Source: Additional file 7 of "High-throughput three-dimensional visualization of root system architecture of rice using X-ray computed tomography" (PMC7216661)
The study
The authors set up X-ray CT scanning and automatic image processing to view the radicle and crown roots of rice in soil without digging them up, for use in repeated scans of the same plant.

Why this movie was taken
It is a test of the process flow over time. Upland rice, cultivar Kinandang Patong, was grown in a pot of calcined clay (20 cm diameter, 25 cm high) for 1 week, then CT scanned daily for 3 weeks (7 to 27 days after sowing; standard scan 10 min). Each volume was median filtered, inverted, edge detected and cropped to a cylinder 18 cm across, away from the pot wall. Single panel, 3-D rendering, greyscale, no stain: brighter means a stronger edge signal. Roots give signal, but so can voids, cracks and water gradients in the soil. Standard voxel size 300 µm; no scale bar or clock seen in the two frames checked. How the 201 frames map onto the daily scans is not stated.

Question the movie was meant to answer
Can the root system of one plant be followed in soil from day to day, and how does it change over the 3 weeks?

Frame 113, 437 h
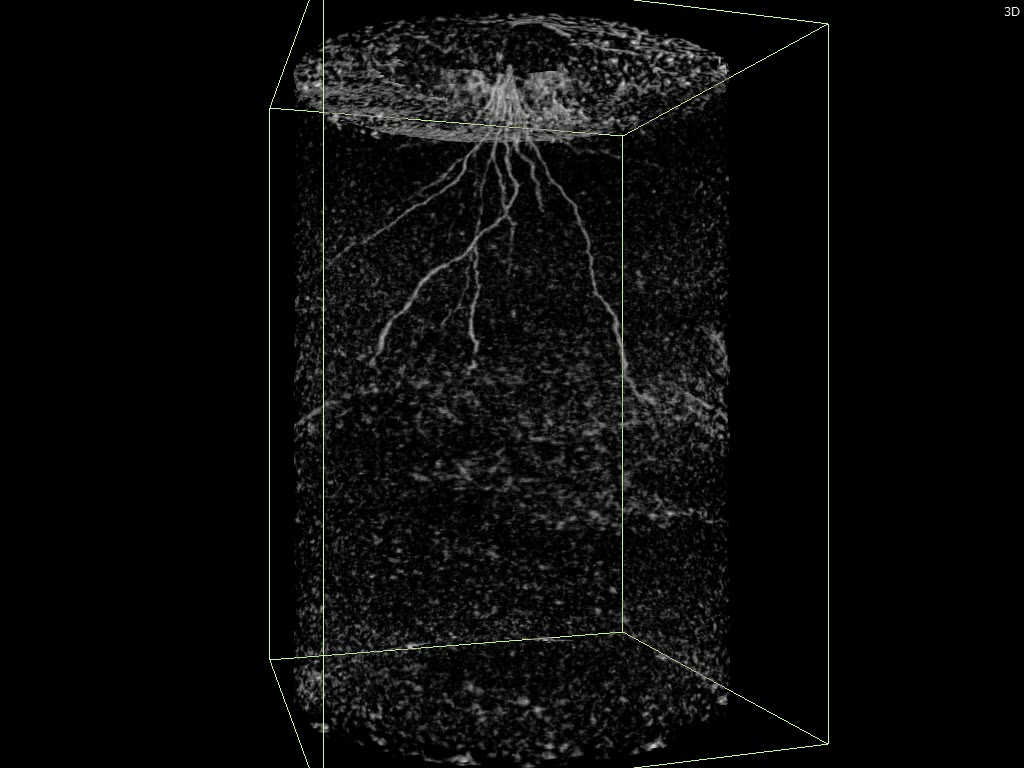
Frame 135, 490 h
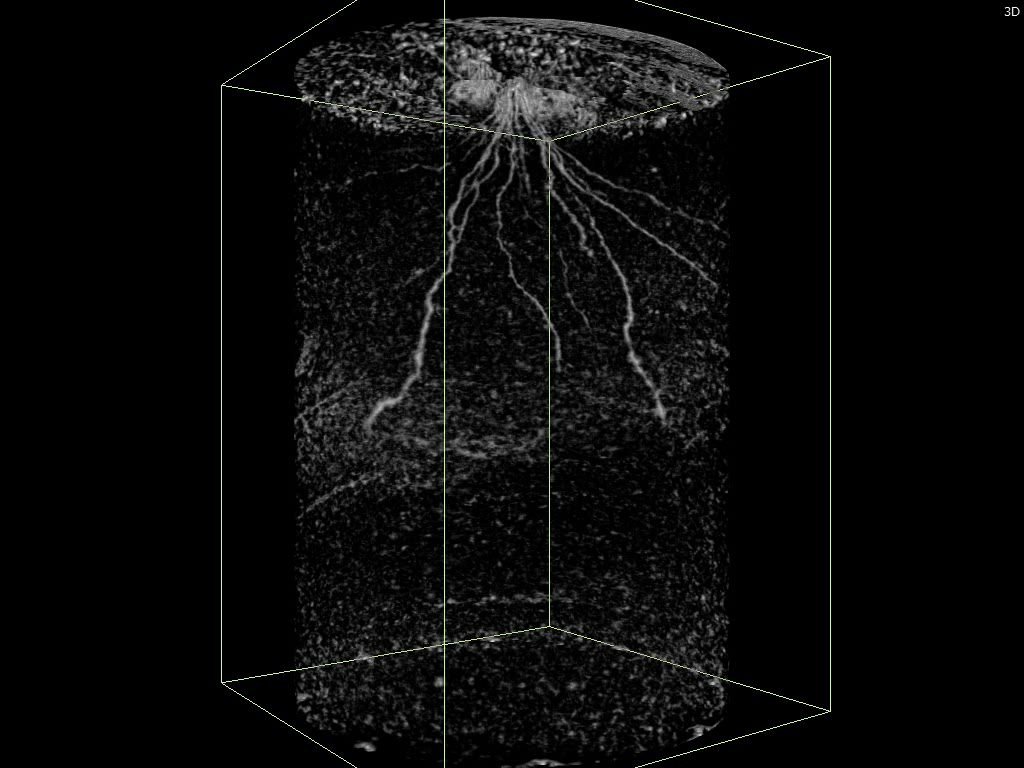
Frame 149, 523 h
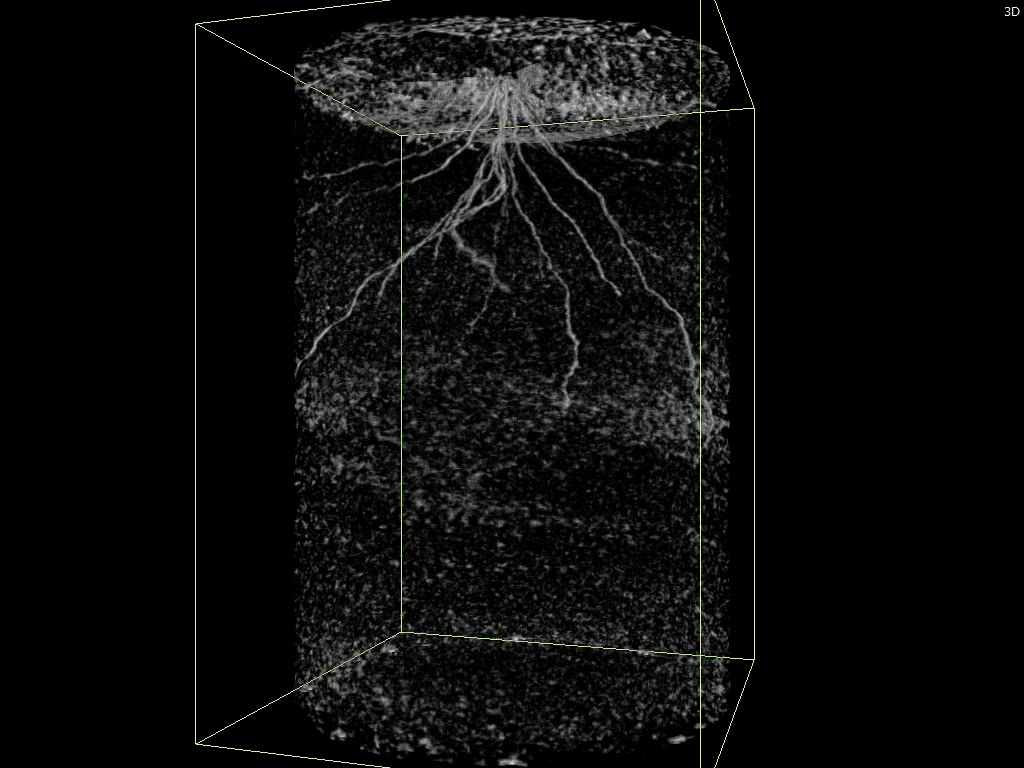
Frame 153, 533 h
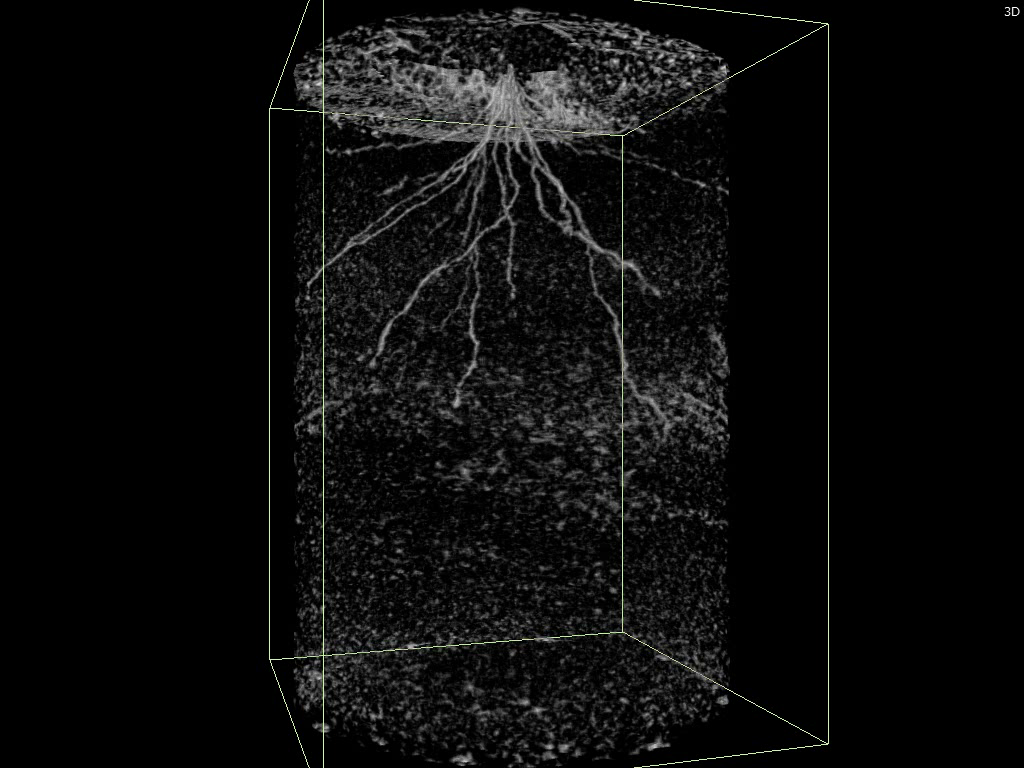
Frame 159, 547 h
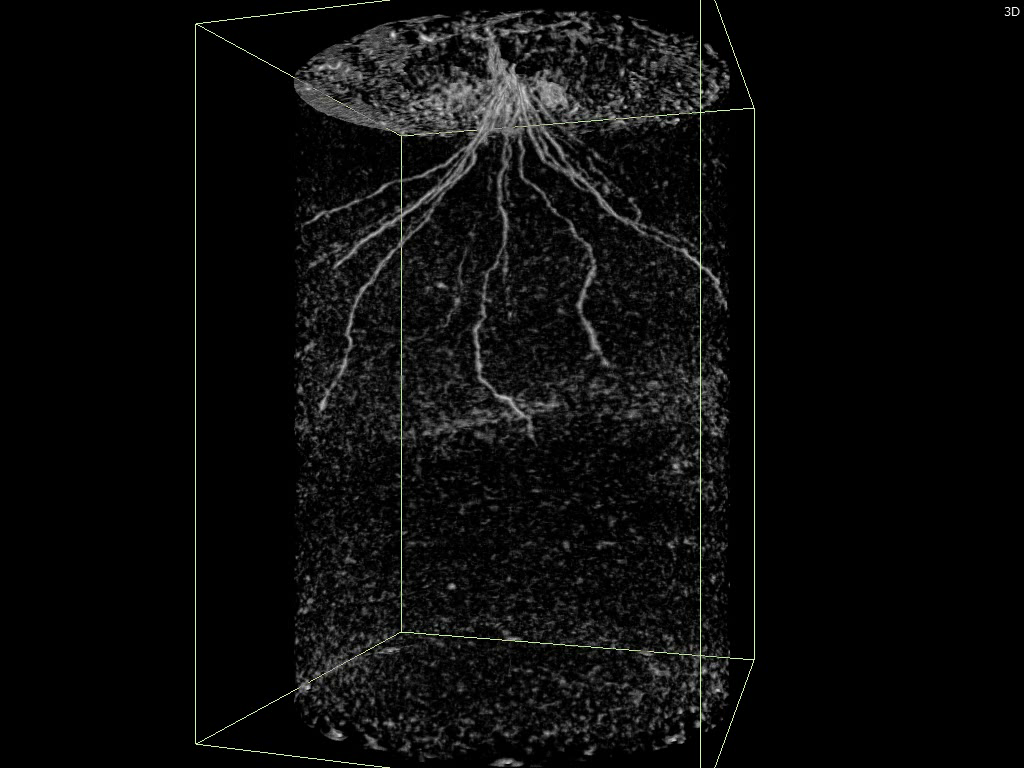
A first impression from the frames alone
The deepest root turns around the pot rather than inward or outward, so the wall may explain its bend and slowing. Frames: the bend is present from about 437-442 h and kept to the end; the traced end descends only slowly from just past half to nearly two-thirds depth. As the pot turns (497 to 509 h, and 593 to 605 h), this end swings almost as widely as a point on the cylinder side, after allowing roughly for perspective. The sideways part therefore runs around the pot close to the crop boundary, not across its interior. The notes favoured a packing or moisture step in the band. Inference: a tip reaching the outer soil and being led along or near the wall, or weaving in and out of the crop, could give both the bend and the apparent slowing. Band and wall are confounded because the root meets both at about the same time.

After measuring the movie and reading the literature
Sideways root bend lies short of pot wall
Rebuilding the root in three dimensions from the turning movie shows that one deep rice root swings sideways around the pot roughly 2 cm short of the expected wall position, while 19 of 20 shallower root pieces in the same outer ring (two pots) still head mainly outward, so wall contact is a poor explanation; the real cause is untested.

What could not be tested comes first: the pot wall is cropped out of the movie, and there are no wider pots, band-free pots or soil-strength data. The cause of the bend is therefore open. What can be tested is whether the root bends at the wall.

The first reader saw the deepest root bend sideways at mid-depth and proposed that the wall turns and slows it. The geometry is right. The pot turns once every 40 frames, so the last full turn can be back-projected into a volume; roots come out sharp for one rotation sense and vanish for the other. This one root grows outward, turns almost straight down at 7.9-8.0 cm from the axis, then swings about 17 degrees around the pot, staying at 8.0-8.3 cm for 4 cm of its length. It still descends as it does so.

The wall is expected at about 10 cm, from the stated pot size and another pot's figure, and the pot base seems centred. The gap is thus roughly 2 cm. In the same ring, 19 of 20 shallow root pieces head more outward than sideways: 3 of 4 in this pot and 16 of 16 in a second. Contact with the wall is unlikely.

Some measurements lean the other way. The one shallow exception is in this pot, short pieces of another root also lean sideways, and sideways heading rises with radius here, though not in the second pot.

Depth may matter. Both deep pieces in the ring, one per pot, are sideways, which speaks against wandering alone. But that is two roots, and steep roots pass this test easily. This root turns where the soil band's texture begins, yet the band was weak at that time, and the second pot's root began turning above its own band, at about 7.2-7.8 cm. Wandering and a soil step cannot be separated.

Visible growth falls from about 1.8 to 0.6 cm/day, clearly only after the bend has begun. Some of this may be lost visibility: another root's trace stops in mid-soil, and a deep fragment appears late without a link. A streak beneath this root does not show continuity.

The source paper crops to avoid wall influence, and the group's later paper says the crop removes roots redirected by the wall. The daily projections were not available. What remains is a correction about one root.

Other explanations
1. Depth-related packing or moisture step: about 35%. FOR: A's turn begins at z 0.03 where band signal rises (7-8 at z 0.11 to 14-15 at -0.05 in frames 122-201); the deep ring pieces in both pots are sideways, 2 of 2. AGAINST: when A bent, the band in its sector was weak (11 against 7-8); root E starts turning above its own band; F's drift also starts above it. No strength or moisture measurement exists.
2. Wall contact or guidance, as proposed: about 7%. FOR: near-constant radius over 4.1 cm; in the main pot mean tangential component rises from 0.21 to 0.34 with radius at shallow depth; root D travels more sideways than outward at 7.6-8.8 cm, the 1 of 4; two short pieces of root C do so too. AGAINST: expected 1.7-2 cm gap; 3 of 4 and 16 of 16 shallow pieces still head mainly outward; tangential component does not rise in the second pot (0.28 to 0.23); root C resumes outward growth to 8.7 cm.
3. Weaving in and out of the crop makes the bend: about 3%. The bend is continuous and inside the crop.
4. Slowing is partly lost visibility (about slowing, not the bend): about 45%. FOR: root B's trace ends near z 0.07, inside the crop, and hardly moves for about 80-100 frames; a deep fragment (z -0.91 to -1.11, radius 8.0-8.9 cm) appears late with no visible upper link. AGAINST: a streak below A, chosen after seeing it, ranks in the top 2-3% of azimuths at z -0.8 to -1.1 but only top 21-32% at -0.4 to -0.8 in the same late windows, so continuity is not shown.

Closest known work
Nearest opened: PMC9733169 (passages): same group, cultivar, pot size and 7-27 days after sowing; measures individual root elongation and says the 18 cm crop eliminates roots that changed direction by touching the wall. So wall deflection is known and the crop was meant to exclude it. Left as new: only that this one root bends sideways inside that crop. PMC7216661 (opened, passages): same movie; does not measure this root. PMC11477179 (opening of abstract only): rice root circumnutation and obstacle avoidance. PMC5847610 and PMC9335218 (openings only): rice roots in hardpan or compacted soil; compaction was not measured here.

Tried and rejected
Opposite rotation sense: roots vanish. First tip detector erratic in band noise, replaced by arrival times. Front-half-only map left much azimuth empty. Crop-edge detection in the second pot was caught by box lines; its centimetre column in a check is discarded and rescaled from a check. Upper parts of traced paths B-D share a route through the crown and were not interpreted; B's path in a check stops short of its visible end. First heading survey failed and was rerun. Voxel averages in a check count long roots heavily, so pieces were counted instead; pieces may still split one root or merge neighbours.

